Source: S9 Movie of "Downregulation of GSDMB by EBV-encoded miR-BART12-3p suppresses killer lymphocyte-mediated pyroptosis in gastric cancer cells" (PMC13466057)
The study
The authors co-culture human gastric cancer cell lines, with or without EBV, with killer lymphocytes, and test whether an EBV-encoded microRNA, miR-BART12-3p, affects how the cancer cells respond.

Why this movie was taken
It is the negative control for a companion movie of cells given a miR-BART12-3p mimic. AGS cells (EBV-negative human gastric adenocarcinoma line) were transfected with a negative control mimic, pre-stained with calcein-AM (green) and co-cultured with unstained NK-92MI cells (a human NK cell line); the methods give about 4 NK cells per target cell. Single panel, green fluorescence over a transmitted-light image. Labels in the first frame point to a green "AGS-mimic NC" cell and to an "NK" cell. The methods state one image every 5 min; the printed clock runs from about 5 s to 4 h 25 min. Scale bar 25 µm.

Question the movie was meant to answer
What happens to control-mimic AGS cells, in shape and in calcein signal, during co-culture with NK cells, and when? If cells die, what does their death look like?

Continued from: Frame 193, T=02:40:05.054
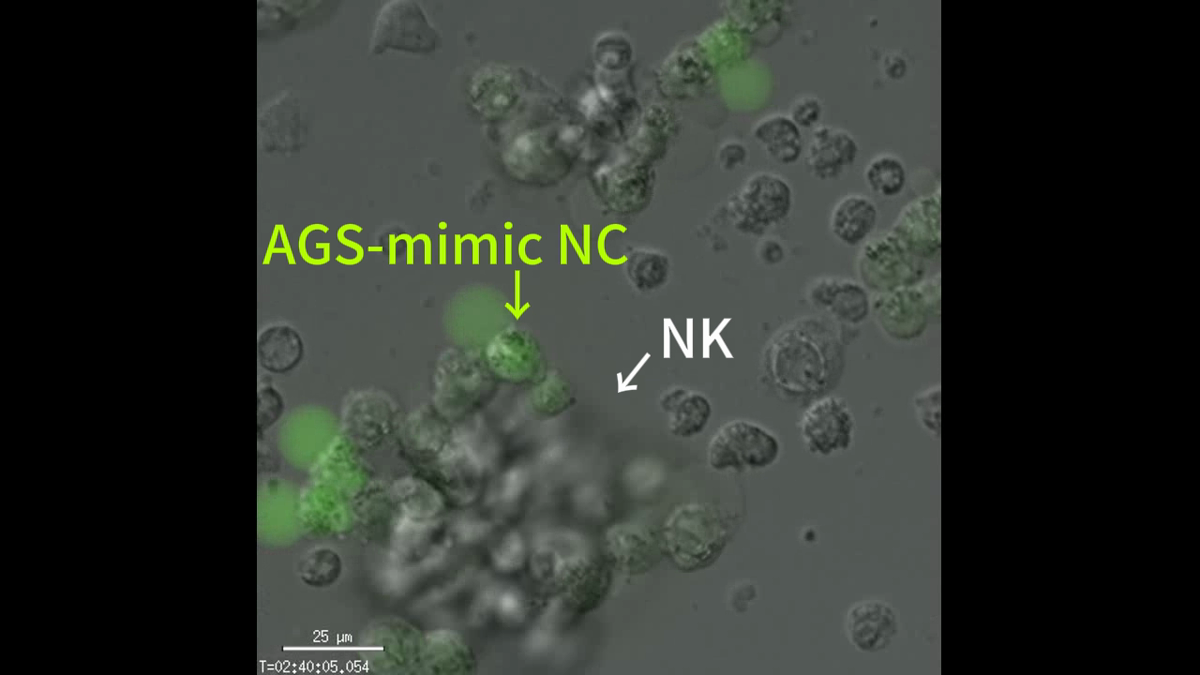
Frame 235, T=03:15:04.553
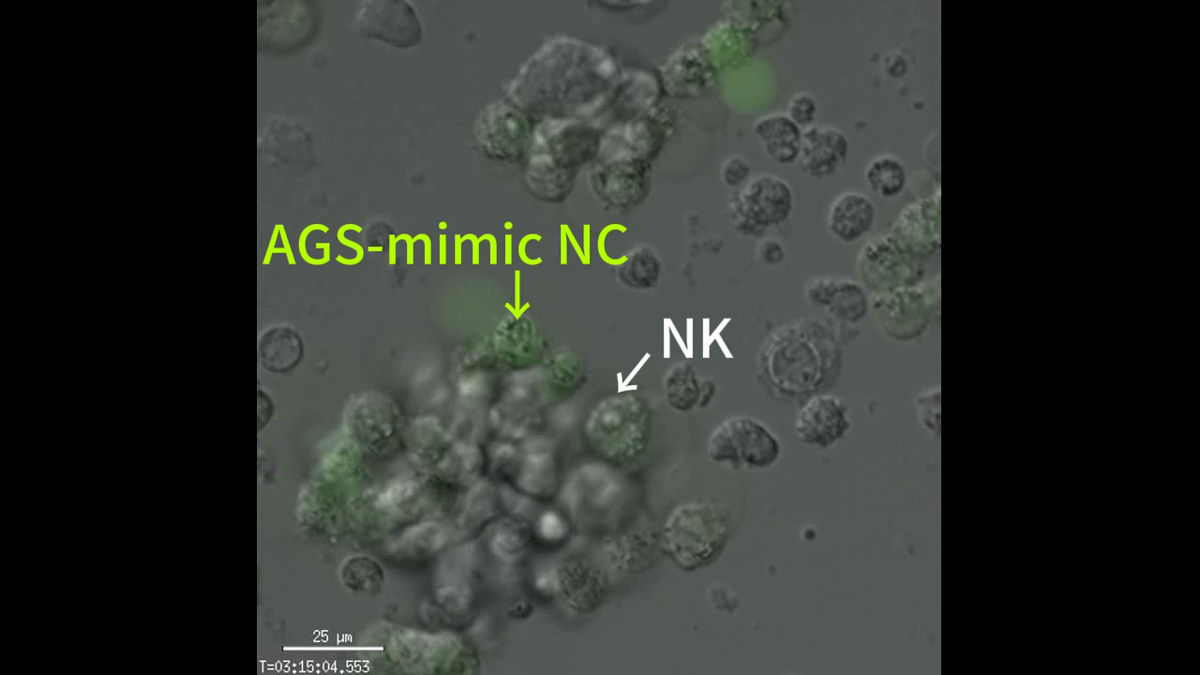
Two ballooned control-mimic AGS cells at the outer ring-shaped island finally rupture. Their bodies and both balloons still hold calcein at 190 minutes, but five minutes later the balloons have vanished and the bodies have lost at least half of their remaining dye, leaving dim, granular ghosts. Having stayed partly sealed for over an hour and a half, they probably failed when stretched membranes burst. The joint loss suggests connected cytoplasm or a shared trigger, perhaps new hits or pulling by the aggregate pressed alongside.

The labelled AGS cell follows a slower route: its balloon fades steadily and its body dims too. With no clear enlargement of the balloon, this favours a slow leak over dilution, so injured cells can fail either gradually or abruptly.

The aggregate, presumably mostly NK cells, keeps rearranging around the remnants, and a granular body with residual calcein, probably a displaced AGS ghost, appears at its edge. In the upper chain, a large unstained body spreads a ruffled edge, then rounds up, so something there remains alive and motile. One ballooned AGS cell at that chain's outer end still retains dye.

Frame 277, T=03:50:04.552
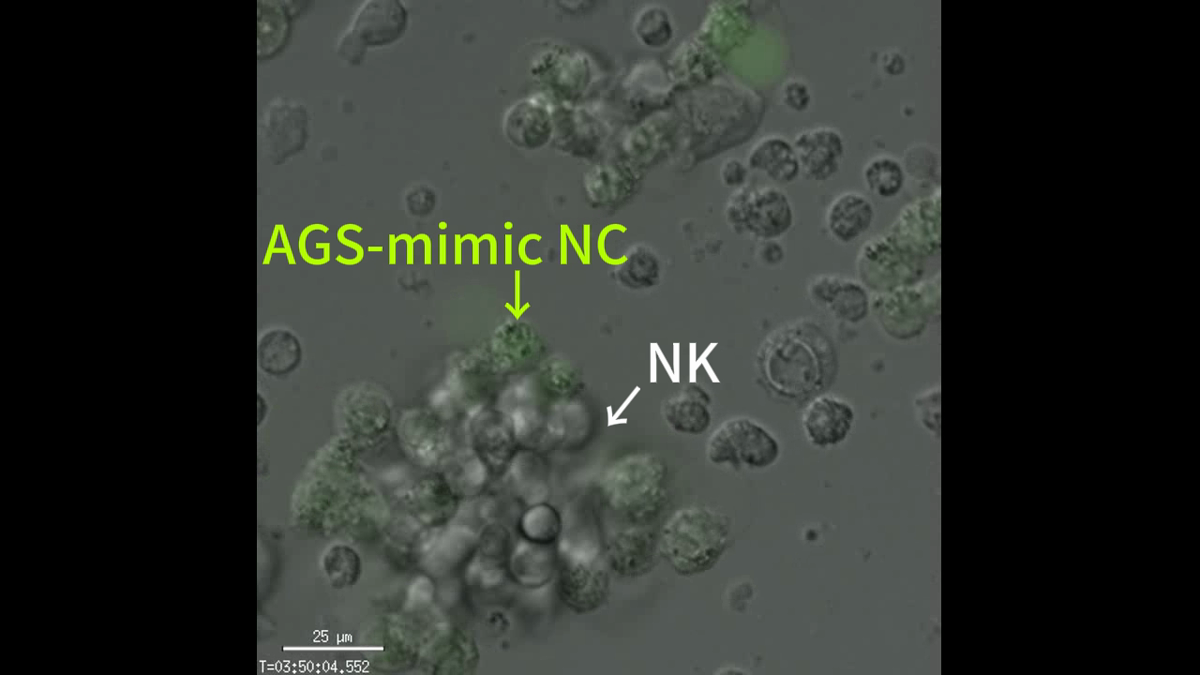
The killing phase is winding down because few control-mimic AGS cells still hold calcein, and those left are leaking rather than bursting. The labelled AGS cell's balloon fades almost to background and its granular body dims a little, supporting a slow leak. The ruptured outer ring-island cells keep only residual dye, which weakens a little further by 230 minutes and is probably trapped in organelles or debris. At the upper chain's outer end, one balloon stays smooth and filled, so that membrane is still largely sealed.

The NK cells, presumably the aggregate, keep rearranging after their targets have failed. A granular body with residual calcein is displaced around their edge, in and out of focus, probably a dead AGS cell pushed passively. Between 220 and 230 minutes the large unstained cell appears to crawl across the upper chain toward its outer end, and the most distant ghost is drawn about 20 µm in toward the others, so living cells there still pull on the remnants. The large cell spreads near the filled balloon without rupturing it. The scattered granular unstained cells hardly move, so they are probably inactive or dead.

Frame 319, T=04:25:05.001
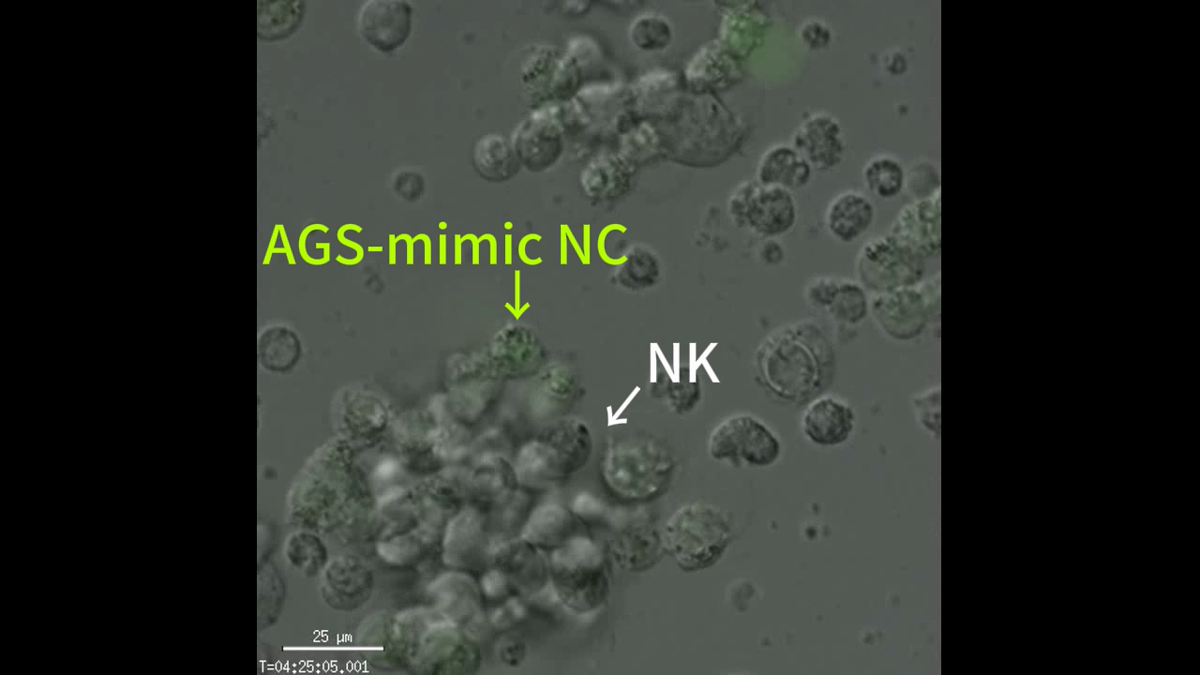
The culture ends with most visible control-mimic AGS cells permeabilised, and no new abrupt calcein loss occurs in these 35 minutes. The labelled AGS cell keeps only patchy residual dye, and its faint balloon has gone. The last filled balloon, on the upper chain, stays smooth but is dimmer by 265 minutes, probably through slow leakage, with bleaching or focus possibly contributing. The dead cells persist as granular ghosts rather than breaking into dye-filled apoptotic bodies, so across the movie death looks predominantly lytic, abrupt in some cells and preceded by long ballooning in others.

The NK cells, presumably the unstained motile ones, outlast their targets. Within the aggregate, smooth cells keep changing neighbours and shifting the loose AGS ghost at its edge; a separate unstained cell elongates with a tail, then rounds up. In the upper chain several smooth bodies are visible, further weakening the single serial-killer reading. The timing and contacts favour NK killing, but without an NK-free control, some spontaneous AGS death cannot be excluded.

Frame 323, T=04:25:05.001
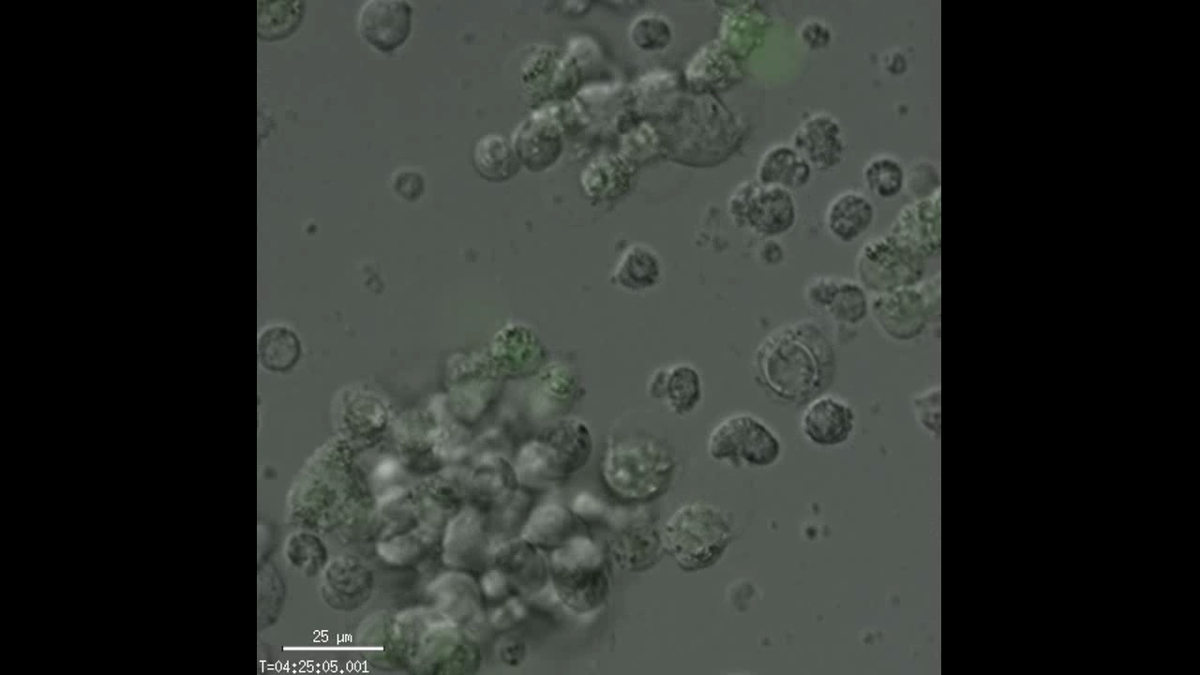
The system has not changed: this is the same 265-minute time point with the labels removed, so neither the control-mimic AGS cells nor the NK cells gained or lost anything here. The labelled AGS cell is still a granular body with patchy residual calcein, and the balloon at the upper chain's outer end still holds diffuse dye, so that one compartment probably remains partly sealed.

With the lettering gone, two unstained cells near the labelled chain can be seen whole. Both are compact and granular with small bodies attached, unlike the smooth cells in the aggregate, and are probably NK cells that are dying or inactive, although debris stuck to them could look similar. Survival beyond the targets can therefore be claimed only for the motile, mostly aggregated NK cells.

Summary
Control-mimic AGS cells begin with intact membranes that retain calcein. NK-92MI cells, presumably the motile unstained cells, crawl among them, touch them and gather on some. The AGS cells then fail individually: part of the ring-shaped island and the tip of the labelled chain empty by 5 min, most of the upper chain between 10 and 40 min, and the triangular island between 45 and 70 min. Motile cells merge into an aggregate by 95 min. The far island, partly outside the imaged area, empties by 115 min, and the smooth pair between 150 and 160 min. Two ballooned ring-island cells burst together between 190 and 195 min. Other cells leak slowly: the labelled AGS cell shows a dye-filled balloon from about 60 min and fades over hours. By 265 min nearly all are granular ghosts, while aggregated cells keep moving. Perforin and granzyme delivery would fit known NK killing, but neither synapses nor granule release is visible, and death receptors or pyroptotic pores remain possible. In other work, granzyme A cleaves gasdermin B during NK-92 co-culture, and only isoforms containing exon 6 then cause lysis (PMC10154425).

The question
Most control-mimic AGS cells die, starting within 5 min and largely finished by about 200 min. Death looks predominantly lytic: calcein drops within one or two intervals in many cells, which turn granular without marked shrinkage, and some swell or balloon; others leak for hours. Neighbours that stay bright rule out bleaching for the abrupt losses (20 and 105 min frames), though it may add to slow fading; the 195 and 265 min frames show the ghosts.

The movie answers what happens and when clearly, but the cause only partly. It lacks NK-free cells, a death dye and pathway markers, so NK killing is likely rather than proven. In the companion movie with the miR-BART12-3p mimic, many AGS cells instead break into clusters of small dye-filled blebs that persist for hours, which looks more apoptotic. Untransfected AGS cells in another companion balloon with dye inside and then dim, as here. Starting density and cell shape differ, so this comparison of single fields is only suggestive.

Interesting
1. Some AGS balloons hold calcein for hours; one in the upper chain is filled by 30 min and still faintly filled at 265 min, nearly four hours later. Clear balloons appear on emptied cells. This may mean swelling can precede full permeabilisation, or that some balloons reseal. Retention is fairly certain, the mechanism is not. Test with propidium iodide, a membrane dye, and blocked calcium-dependent repair.

2. Triangular-island cells survive early contact, and several deaths coincide with the aggregate's arrival. Repeated hits may add up, as reported for cytotoxic T cells on solid-tumour cells (PMC8410835). The far island died without a visible cluster, but its hidden side could have been attacked. Moderate confidence. Test by counting contacts alongside calcium-influx and degranulation reporters.

3. At 195 min the "NK" arrow points at or near a granular body containing calcein. A displaced AGS ghost is likeliest, because a motile cluster moves with other ghosts at 65 to 90 min. It could instead be an NK cell that acquired target material, or the arrow may mean the neighbouring aggregate. Low confidence. Test with separately labelled NK cells and confocal imaging.

